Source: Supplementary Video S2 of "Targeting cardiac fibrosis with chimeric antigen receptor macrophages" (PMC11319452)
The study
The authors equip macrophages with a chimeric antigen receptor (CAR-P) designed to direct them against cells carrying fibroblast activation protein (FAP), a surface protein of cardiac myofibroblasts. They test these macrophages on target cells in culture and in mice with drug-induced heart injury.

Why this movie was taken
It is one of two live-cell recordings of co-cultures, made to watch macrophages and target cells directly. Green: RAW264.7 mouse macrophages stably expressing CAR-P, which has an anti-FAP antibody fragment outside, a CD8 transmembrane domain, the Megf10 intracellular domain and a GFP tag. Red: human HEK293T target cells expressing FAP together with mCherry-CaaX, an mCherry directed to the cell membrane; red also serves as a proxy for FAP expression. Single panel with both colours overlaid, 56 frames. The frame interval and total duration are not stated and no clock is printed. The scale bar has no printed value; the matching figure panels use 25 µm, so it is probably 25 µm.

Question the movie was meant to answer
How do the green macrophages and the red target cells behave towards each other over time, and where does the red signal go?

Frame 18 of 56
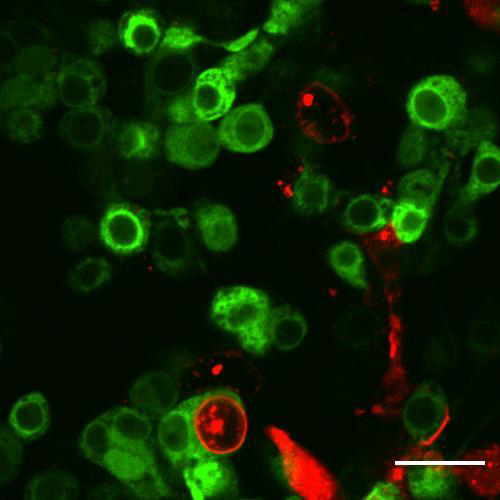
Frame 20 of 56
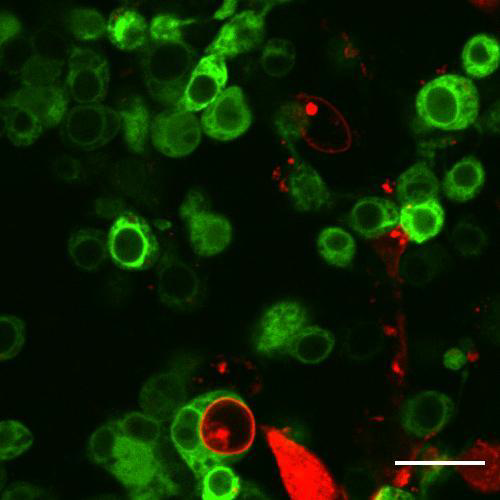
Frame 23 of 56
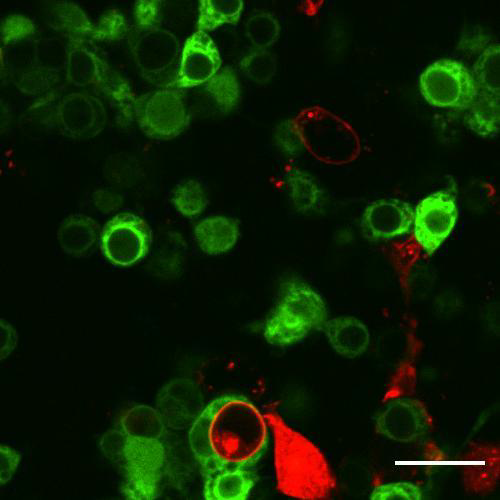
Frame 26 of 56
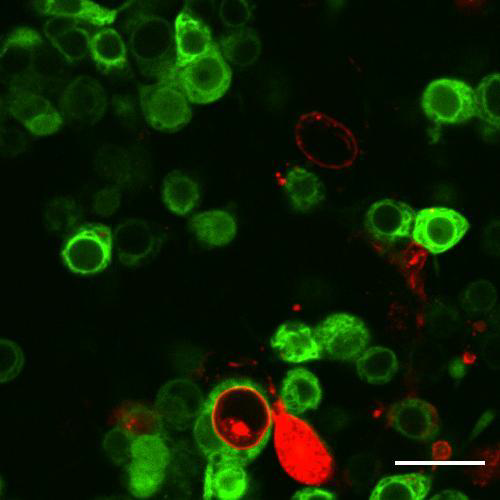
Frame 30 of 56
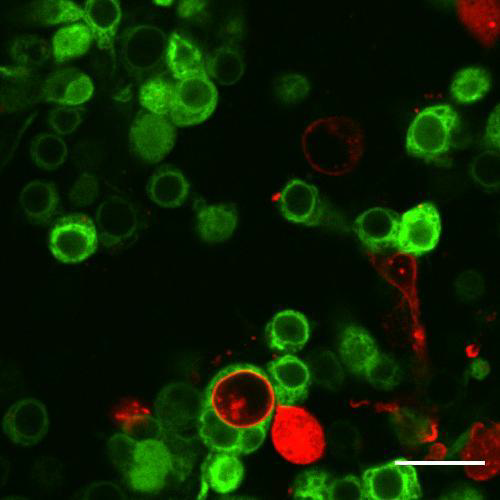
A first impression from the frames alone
Whole-cell cargo stays structurally intact for about 40 frames. Seen: the mCherry-CaaX ring remains smooth and unbroken until the end, with no fragmentation, shrinkage or spread of mCherry into host cytoplasm. Known: mCherry resists acid and proteolysis, so signal alone is weak evidence, but loss of membrane geometry would still be expected on breakdown. Inference: maturation may be delayed, the inner cell may be alive, or the uptake may be target-driven (entosis). This matters because uptake would then not equal killing.

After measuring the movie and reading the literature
Swallowed target cell looks intact two hours later
In the one case filmed, a whole target cell swallowed by an engineered macrophage kept its round, unbroken red outline for about 1.8 to 2 hours, until the film ended; whether that cell was alive, or its digestion unusually slow, was not tested.

What is missing comes first. No dye or sensor in this film reports whether the swallowed cell was alive or whether its compartment was acidified, nobody has measured how long such a meal normally takes here, and there is one example (1 of 1). All 41 frames of Video S1 contain no second whole-cell uptake.

What is seen is solid. A green macrophage holds a red-rimmed cell about 15 um across, and the rim is unbroken in 40 of 40 traced frames, 17-56. Brightness (about 182) and roundness (0.98) show no trend, and area ends slightly larger, not smaller. The measure can fail: painted gaps were found in 9/9 frames at 15 degrees, 7/9 at 30 and 9/9 at 60, none in unmodified frames, and an artificial shrink was recovered. Red in the host cytoplasm stays flat at about 19, although a leak under roughly 10% of the cargo's red could hide. A compact cluster inside mostly rotates with the cell, less well at frames 33 and 48.

The paper's Fig. 1e supplies the clock. Five of six panels fit 3 min per frame; the 837 min panel is one frame off. Frames 17-56 last about 117 min. Green surrounds the rim fully only from frame 21, so the secure figure is 105 min in one focal plane. Frame 17 is not a clean closure: red overlapped this macrophage at frames 4-7 and then left focus.

So uptake was not followed by visible breakdown within about two hours. That is not evidence of delay: the cargo is very large and mCherry tolerates acid and proteases. The refuter 'tens of minutes' is not met, yet two hours without a reference decides nothing. A living cell, a dying cell and a membrane ghost remain open. Target-driven entry is unlikely in an antigen-directed phagocyte, but the entry was out of focus, so it is untested too.

The paper shows the intact rim to 915 min without discussing cargo fate; its supplementary figures could not be opened. The nearest known work, PMC5617392, showed that antibody-driven macrophages take in live lymphoblasts, most of which die afterwards while a few leave alive. CAR-P uptake of whole mCherry-CAAX cells dates from 2018 (PMC6008046). What is left as new is one cell's timing. It is a caution against reading engulfment counts as killing, and no more. A pH-sensitive target label with a viability dye, over about 12 h, would settle it.

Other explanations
1. Target dead or dying, with a stable membrane ghost (about 25%). FOR: smooth ring, no self-driven blebbing seen; membrane-bound mCherry would mark a ghost equally; interior movement can be passive. AGAINST: no shrinkage or fragments; compact cluster and darker zone resemble ordinary cell layout. No viability test.
2. Inner cell alive throughout because the phagosome fails to mature promptly (about 10%). FOR: intact layout; interior pattern changes that rotation does not fully explain (frames 33, 48). AGAINST: those changes also fit focus shifts; no division, escape or autonomous shape change; ring elongation at frames 36-42 goes with host shape.
3. Entosis-like, target-driven entry (about 3%). FOR: cell-in-cell geometry; entry out of focus at frames 8-16, so direction of force unreadable. AGAINST: antigen-directed Megf10 host; Fig. 1c shows that uptake depends on CAR signalling and antigen, though it counts mCherry-positive vesicles, not whole cells.
4. Overlap in z rather than enclosure (about 2%). FOR: single plane, focus shifts at frames 17-20 and 31-33. AGAINST: GFP is excluded from the lumen (about 12) and surrounds it for 36 of 36 frames from frame 21 while both move about 145 px together.

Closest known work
Nearest: PMC5617392 (opened by passages): anti-CD47; over 90% of lymphoblasts had mitochondrial potential when phagocytosed, almost all lost it later, a small proportion came out alive, in 6 h films. Same idea, uptake precedes death, and with the viability test missing here. Left as new: only that one FAP-targeted CAR-P cargo keeps its membrane outline for about 1.8-2 h.
PMC6008046 (opened by passages): original CAR-P paper; whole mCherry-CAAX Raji cells engulfed, filmed every 5 min; whole-cell uptake rare, bites common. The whole-cell videos use FcRg and tandem receptors, but Megf10 is reported to do it too. The passages read do not follow cargo integrity.
PMC10582093 (opened by passages): delayed, incomplete digestion of prostate cancer cells in macrophages, leading to viable hybrid cells; other cells and a longer scale.
PMC7822940 (opened by passages): entotic vacuoles with live inner cells keep stable pH, those with dying cells acidify; the missing kind of test, in epithelial cell-in-cell.
PMC9184625 (opened by passages): engulfed apoptotic Jurkat-GFP lose GFP as acidification rises; apoptotic cargo and acid-sensitive GFP, not comparable with ring integrity.
PMC11581207 (opened by passages): corpse membrane breakdown inside phagolysosomes in worm embryos; small cargo.

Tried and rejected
Early area increase as swelling: mostly focal plane moving to the equator (frames 17-20). Cluster loss at frames 43-44 as digestion: it returns by frames 48-50. Bleaching or saturation hiding change: ring median steady at about 182, below 255. First free-cell contour mis-seeded, discarded and rerun. Fragmenting neighbour as control: contours followed the wrong edge. Free cell as main control: too dim and mis-traced in places, replaced by painted gaps and artificial shrinkage. Cluster movement as proof of life: passive rotation or focus can explain it.

